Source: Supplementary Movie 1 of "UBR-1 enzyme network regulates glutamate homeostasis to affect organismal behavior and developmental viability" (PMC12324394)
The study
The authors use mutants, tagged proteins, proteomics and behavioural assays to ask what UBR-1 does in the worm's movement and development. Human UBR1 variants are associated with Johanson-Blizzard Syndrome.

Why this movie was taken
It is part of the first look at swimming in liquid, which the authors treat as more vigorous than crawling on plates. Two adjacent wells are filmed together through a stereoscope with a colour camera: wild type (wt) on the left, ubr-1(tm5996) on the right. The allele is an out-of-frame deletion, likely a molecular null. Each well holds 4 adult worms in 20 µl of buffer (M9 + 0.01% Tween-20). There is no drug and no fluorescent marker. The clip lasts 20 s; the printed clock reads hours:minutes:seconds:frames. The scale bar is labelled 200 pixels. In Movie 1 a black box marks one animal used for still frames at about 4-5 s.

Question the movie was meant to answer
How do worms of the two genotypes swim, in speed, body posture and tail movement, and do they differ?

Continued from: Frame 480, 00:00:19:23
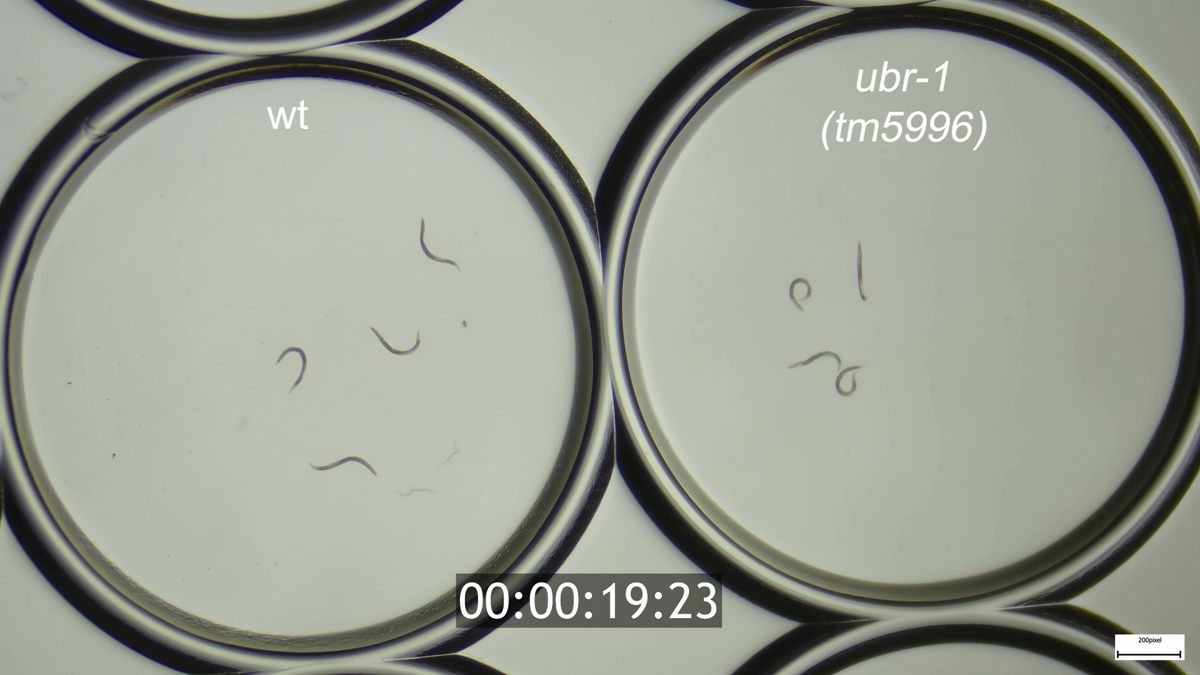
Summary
Adult worms swim by alternating contraction of dorsal and ventral body-wall muscles, with cholinergic excitation on one side paired with GABAergic relaxation of the other. The head is the paler end, so swimming direction can be read. Wild-type forward swimmers send waves from head to tail every 0.6–0.8 s. Three episodes in wild type are reversals, with waves from tail to head at about 1.2–1.4 s per cycle (0–2 s, about 7–12 s by the wall, 17–20 s); the first two end in a tight head coil, probably a turn. *ubr-1* worms swimming forward range from about 0.65 to 1.2 s and shift pace, and their heads bend as deeply and quickly as wild type. Their tails differ. The uppermost mutant's tail moves little from the start. Another makes a very slow reversal (about 6–10 s), coils for about 1.5 s, then swims forward with its tail still hooked to one side until about 17 s. Late handover between opposing posterior muscles is my best guess. In other work, loss of GABA transmission also slows swimming (PMC7986531), but nothing here reports neuron activity.

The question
Largely answered for these eight worms. Mutants beat more slowly on average, most clearly at 14:00–15:11 (about 0.9–1.2 s in two free swimmers against 0.6–0.8 s), but individuals overlap. They also travel more slowly, about 0.05–0.13 body lengths per second against 0.12–0.18, again overlapping. Tail movement differs most. In forward swimming the tail swing of the uppermost mutant is about a quarter to two-thirds of wild type, it nearly vanishes in the long-curler, and it is near normal in the former partner. Coiling occurs in both genotypes and does not separate them. The authors' second example clip shows the same tendency to slower beats and smaller tail bends. Four worms per well and contact between mutants limit the comparison.

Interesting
1. The long-curling mutant kept its tail bent to one side for about 8 s (about 9–17 s) while, from about 12 s, its head alternated roughly once per second. Regional loss of inhibition or excess excitation of posterior motor neurons could explain this. I am fairly sure of the behaviour and unsure of the cause. Calcium imaging of posterior muscle and motor neurons in swimming worms would test it.

2. The same mutant's reversal took about 2.4 s per half-cycle at the tail, against about 1.2–1.4 s for a whole cycle in wild-type reversals. On plates, *ubr-1* mutants make long, stiff reversals with synchronised A-class motor neuron activity (PMC5931689); a related fault could act here, although this body bends deeply. Confidence is moderate, from one animal. Scoring evoked reversals in liquid, with *got-1* loss as a suppressor, would test it.

3. Three mutants are about 7–15% shorter than the wild-type worms along the body midline, while the lowest mutant is as long as wild type. Slower growth, younger age or muscle hypercontraction could explain this. Confidence is low to moderate, because lengths overlap in the second clip. Measuring age-matched worms before and after muscle relaxation, with rescue of *ubr-1*, would separate these.

